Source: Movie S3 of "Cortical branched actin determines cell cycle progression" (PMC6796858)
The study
The authors work mainly with MCF10A, an immortalised, non-transformed human breast epithelial cell line. They alter the Arp2/3 complex, which makes branched actin, and its regulators, and examine cell migration and cell cycle progression. The complex contains one of two alternative versions of a subunit, ARPC1A or ARPC1B.

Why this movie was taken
It is the gain-of-function part of the comparison of the two versions. Three panels, left to right, labelled GFP - Ctrl (control line, presumably GFP alone), GFP - ARPC1A and GFP - ARPC1B: MCF10A lines stably expressing each protein. Single cells migrate randomly, with no imposed direction. Transmitted-light (apparently phase-contrast) images, 20× objective; GFP fluorescence is not shown. White lines are the tracked paths of cells. One picture every 5 min; the printed clock runs from 0 to 545 min. White scale bar at lower right of the third panel; its length is not given in the text available.

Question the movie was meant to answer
Does expressing extra ARPC1A or ARPC1B change how single cells migrate, in particular how long they keep the same direction, compared with control cells?

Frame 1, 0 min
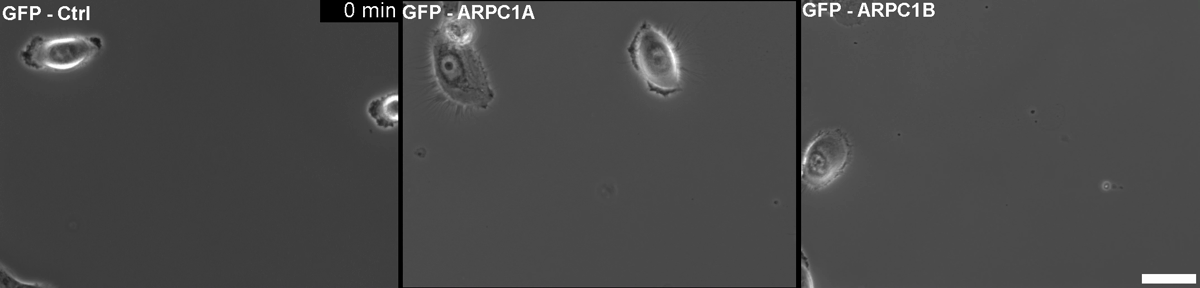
These are isolated MCF10A breast epithelial cells, which crawl by pushing out lamellipodia. In such protrusions the Arp2/3 complex, activated by WAVE downstream of Rac, nucleates actin branches from existing filaments, and the growing network pushes the membrane forward. Adhesions grip the substrate while myosin pulls the rear along. With no imposed direction, a cell's path depends on how long one front stays dominant before another replaces it. ARPC1 is a core subunit of Arp2/3, and in other work complexes containing ARPC1B assembled branched networks more efficiently than those with ARPC1A. Extra copies of either version may therefore shift the mix of complexes and change how stable the front is; the amount incorporated cannot be seen here.

At time zero the cells are attached, sparse and mostly free of neighbours, so contact should steer them little. Dark, ragged margins, probably ruffling lamellipodia, sit at both ends of the elongated control cell and of the more compact ARPC1A cell, so neither has an obvious single front. The other ARPC1A cell is flatter, fringed with fine spikes that could be filopodia or retraction fibres, and touches a bright rounded body. The main ARPC1B cell is oval with a thin, finely serrated rim. No paths are drawn yet, so persistence cannot be judged.

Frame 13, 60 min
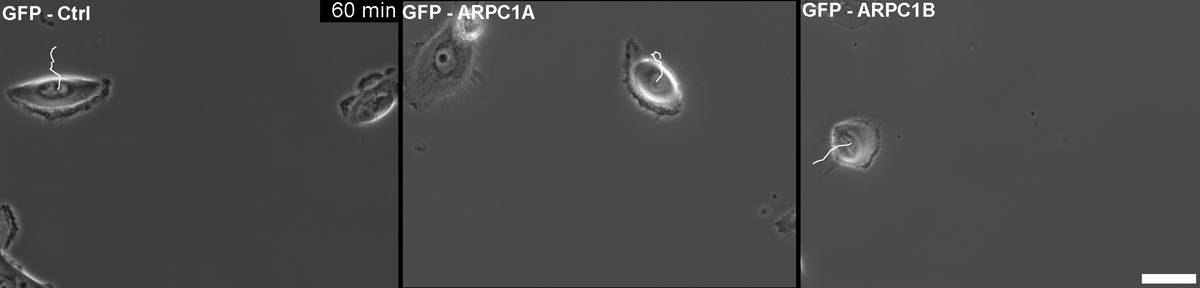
The control cell has resolved its two competing ends into one front. By 10 min a single broad lamellipodium runs along its long flank, and the cell keeps it for the rest of the hour, crawling sideways to its long axis on a nearly straight path. Its opposite edge is smooth and free of ruffles, as expected if branched actin assembly is confined to the front and myosin contraction holds the rear, though neither protein is visible here.

The tracked ARPC1A cell has not settled. Its ruffles shift between flank and ends, and by 45 min a spiky protrusion even breaks out on the flank that had been smooth, so its path curls within about a cell's width. It moves off only in the last 10 min, and by 60 min a narrow ruffling lobe pushes out from one end, away from the main front. The ARPC1B cell stretches, pulls in its rear by about 40 min, leaving retraction fibres, and advances on a fairly straight path behind a spreading front rim.

With one tracked cell per line, these differences could be ordinary cell-to-cell variation; the control already shows that persistence does not require extra ARPC1B.

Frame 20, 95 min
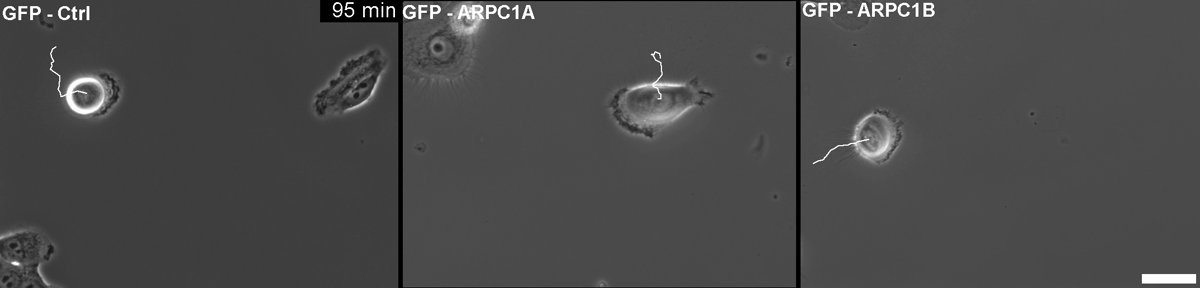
The control cell abandons its front and turns by roughly a right angle. Its flank lamellipodium thins while ruffles build at both tips. By 80 min the flank is smooth and only one tip still ruffles, so protrusion has moved to the end of the long axis. Between 85 and 90 min the opposite tip lets go and snaps in, carrying the nucleus toward the new front. Such a fast recoil suggests that adhesions failed under stored contractile tension. The cell body, now short and thick with a bright phase halo, keeps a ruffling crescent ahead of it. That makes a migratory retraction likelier than mitotic rounding, though later frames must decide.

The ARPC1A cell withdraws its narrow lobe and spreads a broad flank front, but a second ruffling lobe fans out at one end at 75-80 min and folds back by 85 min. Its path zigzags with this brief competitor while still advancing in the same general direction, so its earlier wandering was not a fixed trait. By 95 min its ruffles are gathering toward the ends, which may precede another turn. The ARPC1B cell stays compact and holds the same front and heading.

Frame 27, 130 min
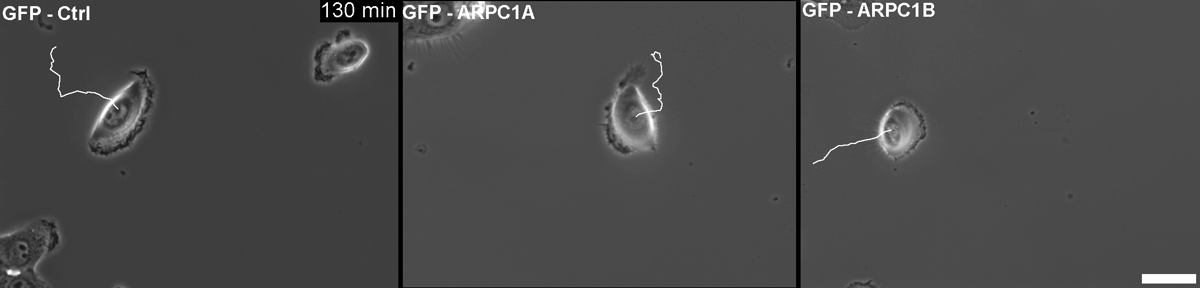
The control cell respreads without dividing, which settles the earlier doubt: its rounding was a migratory retraction. The ruffling crescent left after the recoil widens around the cell until, by 120 min, it is a broad lamellipodium along a newly lengthened flank. The body flattens, the halo shrinks to a smooth rear edge, and one intact nucleus with nucleoli appears. Branched actin growth probably drove this spreading while contractility stayed at the rear. Its heading now bends gradually as the front reshapes, unlike the earlier abrupt switch.

The ARPC1A cell does make the turn its gathering ruffles hinted at. Its narrow end retracts between 110 and 120 min, the opposite side becomes the front, and the path swings by roughly a right angle. By 130 min ruffles also extend at one tip, possibly a new competitor.

The ARPC1B cell keeps its front and nearly its heading, yet covers less ground than the control, so here directional persistence does not mean greater speed.

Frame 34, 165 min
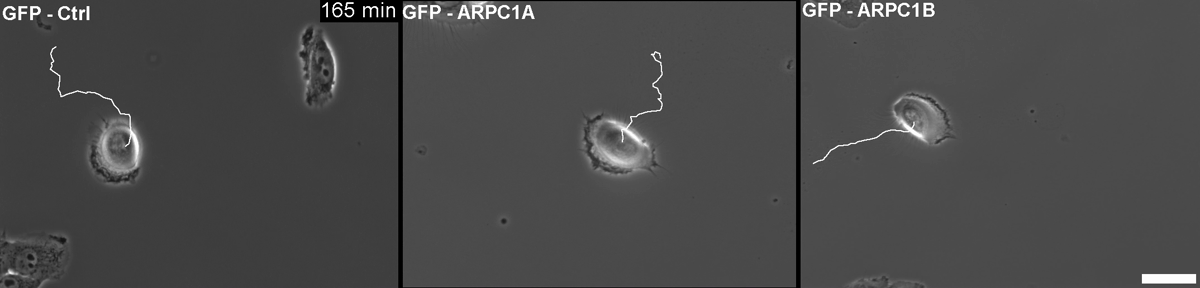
The ARPC1A cell resolves a contest between two protrusions. Its tip ruffle first stretches the cell into a pear shape. By 140 min that tip has narrowed to a few spikes, and by 150 min it has collapsed, leaving a rounded, haloed body with fine retraction fibres behind. The opposite ruffling crescent survives and widens as the cell respreads, bending its path. Probably the losing tip lacked enough branched actin and adhesion to resist contractile pull.

The control cell rounds again between 155 and 160 min, but here the front moves gradually around the margin, from one flank past the tip toward the other side. The heading follows until the path hooks back. Rounding thus accompanies reorientation in both lines, so it is not specific to ARPC1A.

The ARPC1B cell holds its heading until about 155 min, then its rim strengthens on a neighbouring side and its path kinks sharply. This is its first clear turn, so its front is long-lived but not fixed; whether it keeps the new heading remains to be seen.

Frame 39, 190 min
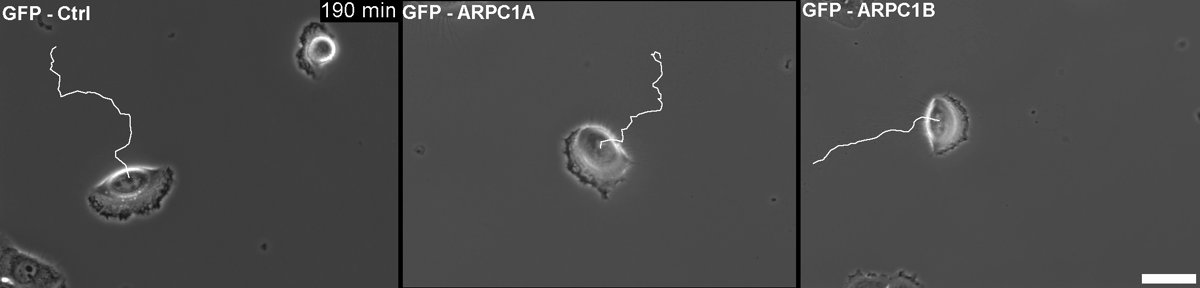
The control cell rebuilds a single stable front. It is fully rounded at 170-175 min, yet its ruffling crescent never disappears. The crescent swings around the margin, then from 180 min spreads into a broad fan, with the nucleus behind it and a smooth, taut rear arc. Its heading returns close to the one before the hook, so the surviving lamellipodium probably preserved polarity while the body contracted. A neighbouring control cell now rounds too, still with a ruffling crescent, which favours migratory retraction over mitosis.

The ARPC1A cell moves in short, jagged steps. It compacts by 175 min and stretches between two opposite tips by 185 min. One tip then collapses by 190 min, leaving ruffles along the flank and other end: another contest between protrusions. It still covers most of the distance the ARPC1B cell does, so repeated front changes bend its path without stopping it.

The ARPC1B cell's kink proves brief. By 175-190 min it is a half-moon with a ruffling front and smooth rear, heading nearly as before. That fits a persistent front that recovers from a wobble, but the control recovers as well, so this is not evidence of an ARPC1B effect.

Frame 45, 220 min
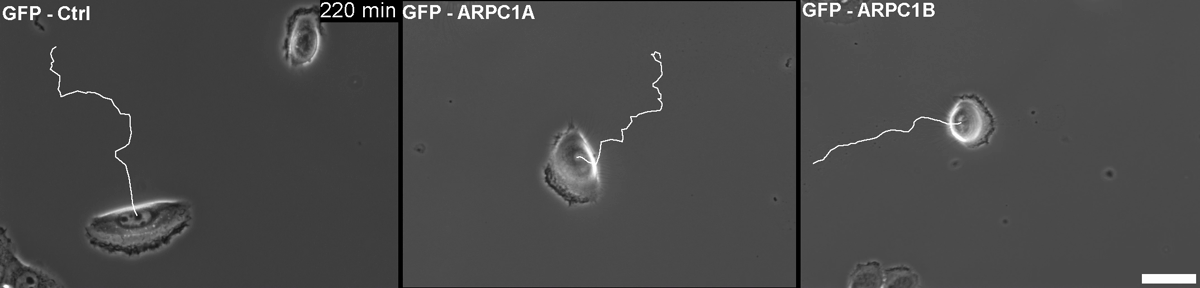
The control cell now shows how persistent an unmodified cell can be. One broad lamellipodium lasts the whole half hour and widens sideways, while the nucleus follows just ahead of a taut, smooth rear, and the path is nearly straight. Its rounded neighbour respreads by 200 min into a single half-moon without dividing, confirming migratory retraction.

The ARPC1A cell compacts by 200 min, leaving fine retraction fibres at its rear, but a ruffling crescent survives. From 205 min this crescent extends around the margin and the cell respreads into a half-moon, turning the path sharply. By 220 min ruffling has weakened at one end and concentrated toward the other, so the front is probably still shifting even with a well-defined rear.

The ARPC1B cell flattens, then contracts abruptly at 215 min and begins respreading, yet keeps its leading rim and nearly its heading. Rounding therefore need not bring a turn; what seems to matter is where protrusion persists. The control's equally steady run still argues against crediting this to ARPC1B.

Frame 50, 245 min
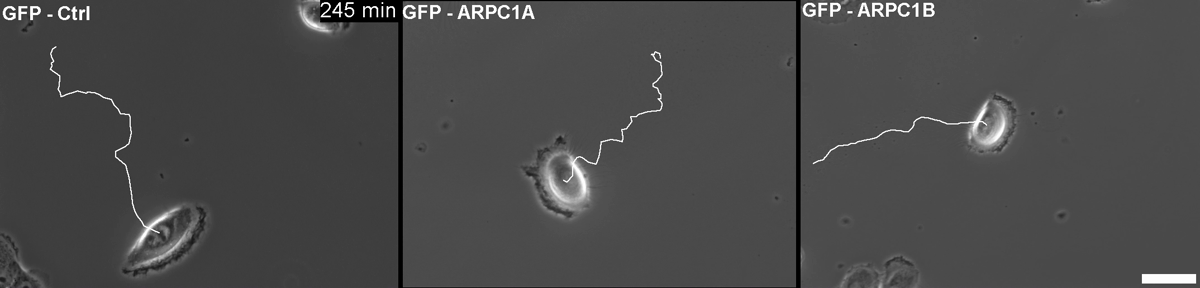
The ARPC1A cell's well-defined half-moon proves short-lived, as its shifting ruffles suggested. Its upper tip retracts by 225 min, and by 230-235 min the body is rounded and strongly haloed, with fine retraction fibres left where the margin withdrew. A ruffling crescent survives, but it relocates: first it centres on the lower side and throws out pointed lobes, then by 240 min it lies along the left flank, and by 245 min it extends up to a new tip as the cell respreads. The path hooks with it. Protrusion probably keeps restarting at neighbouring sites while contraction repeatedly strips away weak adhesions.

The control cell keeps its single lamellipodium, but the front and long axis rotate together, bending its heading gradually. By 245 min the cell is narrower, so its broad spreading has eased.

The ARPC1B cell recovers from its contraction as a compact half-moon, with the same front and nearly the same heading. It advances only about as far as the control, so its steadiness again concerns direction rather than speed, still in one cell.

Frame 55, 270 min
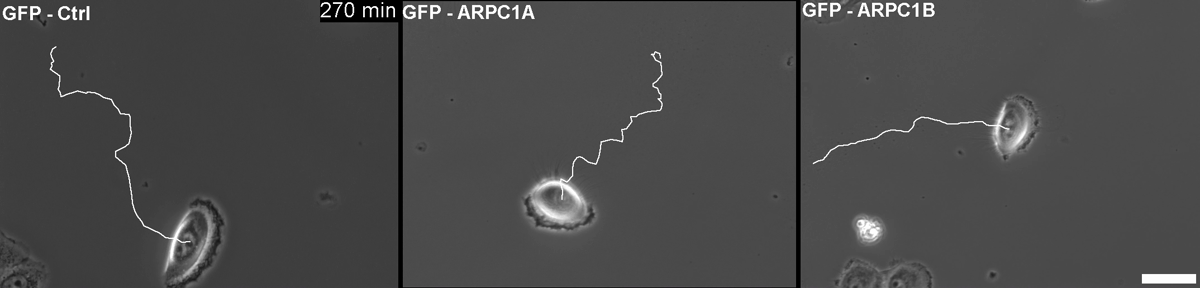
The ARPC1A cell shifts its front again, this time by moving protrusion along the margin. Its ruffles first run along the left flank and spread down and round the lower side from 250-255 min. The opposite upper tip, briefly drawn to a point at 260 min, is pulled in by 265 min. By 270 min the cell is a half-moon with a ruffling crescent below and a smooth rear edged with fine retraction fibres, and its path turns downward after modest net progress, about as much as the ARPC1B cell makes.

The control cell keeps one lamellipodium, but its front and long axis go on rotating together, so its heading has swung well away from the earlier straight run. A persistent front therefore need not mean a straight path. The ARPC1B cell advances modestly on nearly the same heading, with its rim changing shape but staying ahead.

A bright, granular, rounded body drifts into the ARPC1B field by 250 min, some cell lengths from the tracked cell, and shifts without a lamellipodium. By 270 min it has a bleb-like bulge, so it is probably a detached, dying cell drifting in, not a migrating one.

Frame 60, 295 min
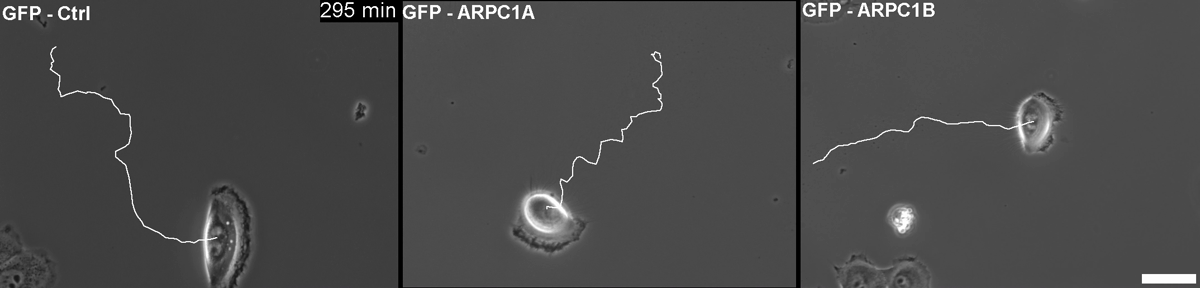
The ARPC1A cell swings its front back and forth and advances only about 60% as far as either other tracked cell. At 275 min its crescent still spans the left and lower margin, with a small second tip at the right end. By 280 min that right end has pulled in to a smooth, haloed edge, and ruffles dominate the left side, extending toward an upper tip by 285 min. That tip then withdraws while the lower margin spreads, and by 295 min the body has rounded again with its crescent back below. Ruffling never stops, so this cell probably does not lack protrusion. More likely it fails to keep protrusion at one site long enough to carry the body far.

The control cell's front stops rotating. The cell lengthens along its lamellipodium and crawls sideways on a straighter path, with a smooth rear. The ARPC1B cell keeps its front and heading and now keeps pace with the control.

The bright body drifts on, its small bulges changing position without any lamellipodium, which supports a loose, dying cell tumbling or blebbing.

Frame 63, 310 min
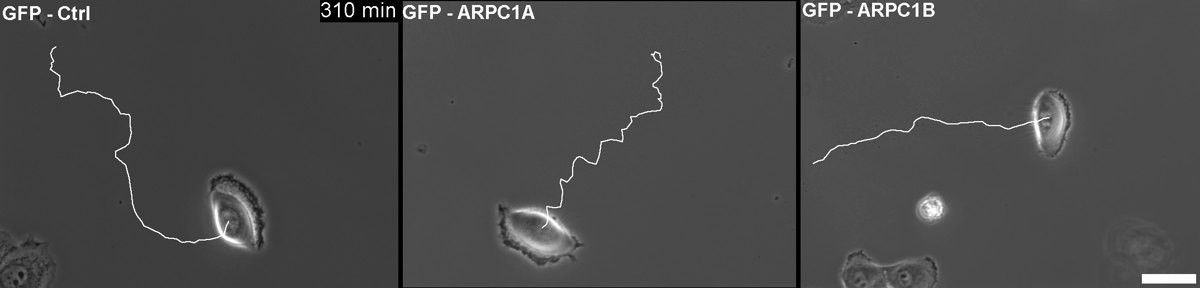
The control cell turns as its front shifts from the long flank toward one end. Its lower end withdraws steadily while ruffling stays strong around the upper end. The cell shortens, the nucleus moves toward the ruffling end and the path hooks upward. Probably contraction released adhesions at the losing end while branched actin growth held the other, so the straighter run lasted only briefly.

The ARPC1A cell now holds its front. It stays rounded at 300 min, then its lower crescent widens into a broad lamellipodium by 310 min, opposite a smooth rear with fine retraction fibres. It travels downward about as far as the control, so protrusion kept on one side does move this body, in line with the earlier interpretation.

The ARPC1B cell keeps its front and heading, though ruffles redistribute along its rim. The bright body moves one way and then partly back, as expected of a loose cell carried passively.

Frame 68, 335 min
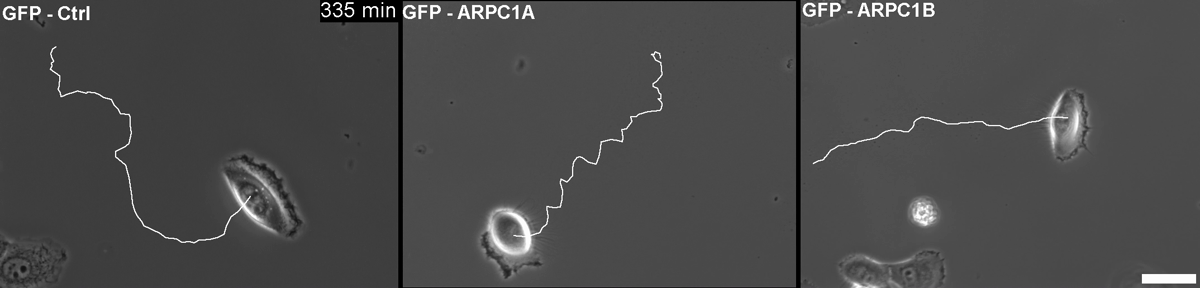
The ARPC1A cell loses the broad front that had just carried it downward. The lamellipodium still spans the lower side at 315 min, but by 320 min the right tip has pulled in, leaving fine retraction fibres, while ruffles build at the opposite end in pointed lobes. The body is rounded and strongly haloed by 325-330 min. Its ruffling shrinks to a crescent that slides from the left side to the lower side by 335 min, so the path jogs left and then nearly stalls. Probably contraction released one end before the broad front could be secured by adhesions, and protrusion restarted beside it.

The control cell goes the other way: ruffles held near one end spread back along a lengthening flank, opposite a smooth rear. It now crawls sideways up and to the right, so its hook has settled into a new heading.

The ARPC1B cell keeps its front and heading but advances only slightly, again showing directional steadiness without speed.

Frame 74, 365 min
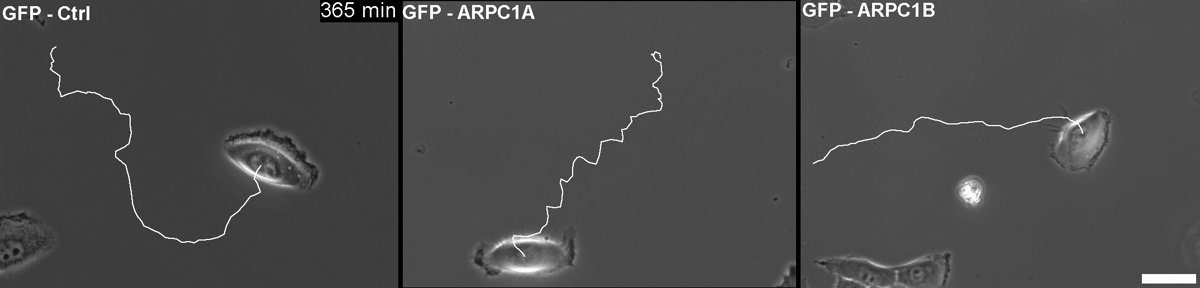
The ARPC1B cell makes its second clear turn, after more than two hours on nearly one heading. Its front holds until about 350 min, with retraction fibres left behind the smooth rear. Ruffling then weakens along the old front and gathers toward the lower margin, and by 365 min it reaches round to the former rear side. The cell tilts and its path bends downward. Branched actin assembly has probably shifted along the margin, so this long-lived front can still be displaced; whether the turn lasts is undecided.

The ARPC1A cell respreads from its rounded state by 345 min, but gains little ground. A ruffling lobe grows at its right end by 355 min, and by 365 min the cell is stretched between two ruffling tips, with smooth flanks. This is again an unresolved contest, in which opposed protrusions probably cancel each other's pull.

The control cell keeps one lamellipodium, which rotates with the long axis to face upward, so its path bends without the front being lost.

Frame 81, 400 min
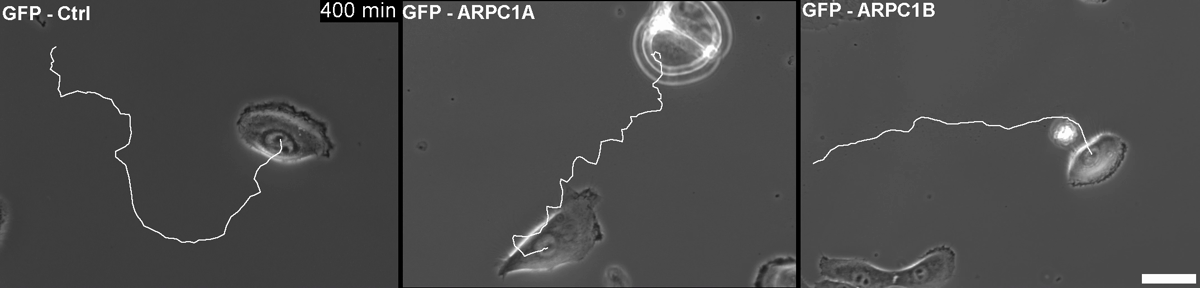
The ARPC1A cell resolves its two-tip contest in favour of the right end. From 375 min the ruffles there expand, and by 380 min they form a fan reaching up and to the right, while the left end narrows into a pointed tail. The path reverses, but the tail is still attached at 400 min and the body gains little ground. Branched actin growth probably secured one side before the losing adhesions could be released.

The ARPC1B cell's turn holds to the end of this interval. It spreads into a broad wedge by 375 min and stays so until 395 min, then pulls in its rear corner by 400 min and moves down and to the right as a compact oval. The loose bright body reaches its rear only after this turn began, so contact is unlikely to have caused it.

The control cell keeps one lamellipodium and goes on crawling upward and to the right. At 390-395 min its rear peels away, leaving fine retraction fibres; the body shortens and forward travel pauses, so even this steady crawler advances partly by episodes of rear release.

The ringed body appearing in the ARPC1A field at 395 min is probably floating above the focal plane, not crawling.

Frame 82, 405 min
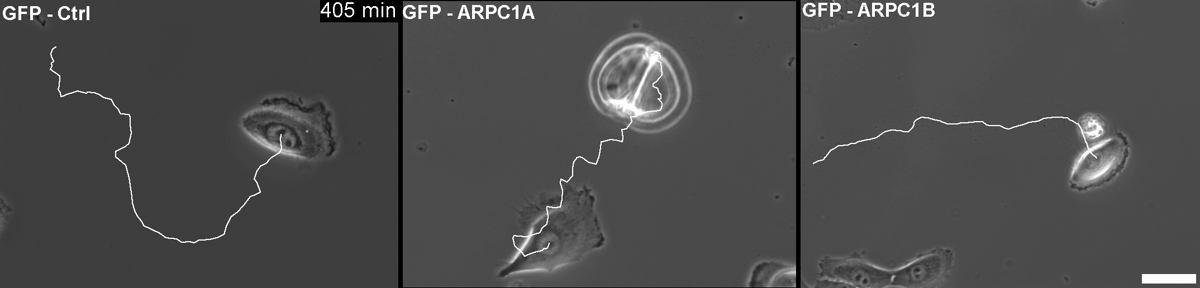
The ARPC1A cell still commits to the end that won the two-tip contest. Ruffles stay concentrated along the fan facing up and to the right, while the opposite tail remains pointed and attached beside a taut, bright edge. Its body barely moves, so release of the old rear adhesions, rather than lack of protrusion, is probably what limits it now.

The control cell concentrates its ruffling toward the upper right as its left end narrows, hinting that the front is shifting along the margin again. The ARPC1B cell contracts into a thicker, more strongly haloed body but keeps ruffles on its leading side, so the turn still holds. The loose bright body shifts along its rear without visibly redirecting it.

The ringed body in the ARPC1A field rotates by roughly a quarter turn and shifts by about two-thirds of its width in five minutes. That supports a floating, out-of-focus object, possibly a detached cell pair, tumbling passively.

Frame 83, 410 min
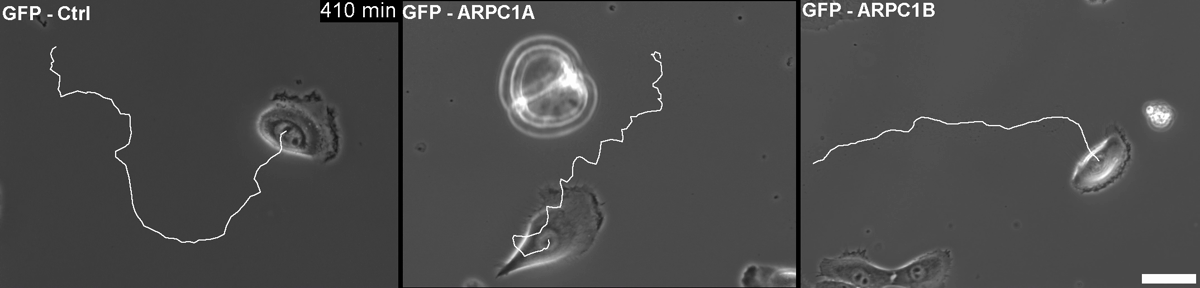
The control cell completes the shift its narrowing left end suggested. That end has pulled in to a blunt, rounded edge, while ruffles now wrap the upper and right margins and the nucleus has moved slightly up toward them. Contraction has probably released the last adhesions at the losing end, letting the body shorten behind a front that never stopped protruding.

The ARPC1A cell remains stalled, with its fan spread up and to the right and its pointed tail still anchored beside the taut edge. This fits slow rear release as the limit, though it is only five more minutes of the same state.

The ARPC1B cell barely advances but keeps its ruffling rim on the lower right. The loose bright body has now come away by about a cell length, and the cell's polarity does not change, so the contact was probably incidental. In the ARPC1A field, the ringed body drifts about its own width and turns again, far faster than any crawling cell here, which further supports floating.

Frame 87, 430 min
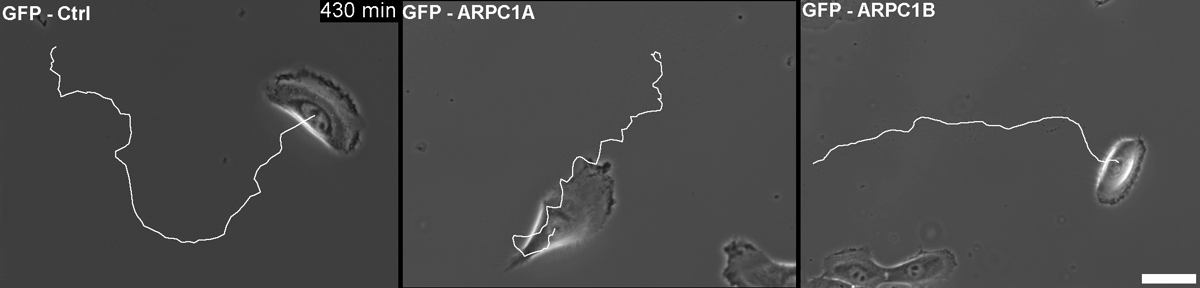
The control cell rebuilds a broad front from the compact state left by its rear release. Ruffling spreads along the upper-right margin from 415 min, and by 420-430 min the cell is a half-moon with its nucleus just ahead of a straight, taut rear. Its path runs nearly straight, so branched actin growth and rear contraction have probably settled again on opposite sides.

The ARPC1B cell swings back rightward. Its long axis tips upright, ruffles line its right side and a smooth, haloed edge faces left. About an hour after its downward turn began it has nearly regained its original heading, still at modest speed; twenty minutes are too few to say whether it will keep it. The swing probably comes from the front sliding back along the margin, since ruffling never leaves the leading side.

The ARPC1A cell stretches instead of travelling. Its front extends upward while narrowing and leaving fine fibres on one flank, but the tail stays anchored and the body only creeps, which still fits slow rear release. The ringed body leaves the field by 425 min, much too fast for crawling.

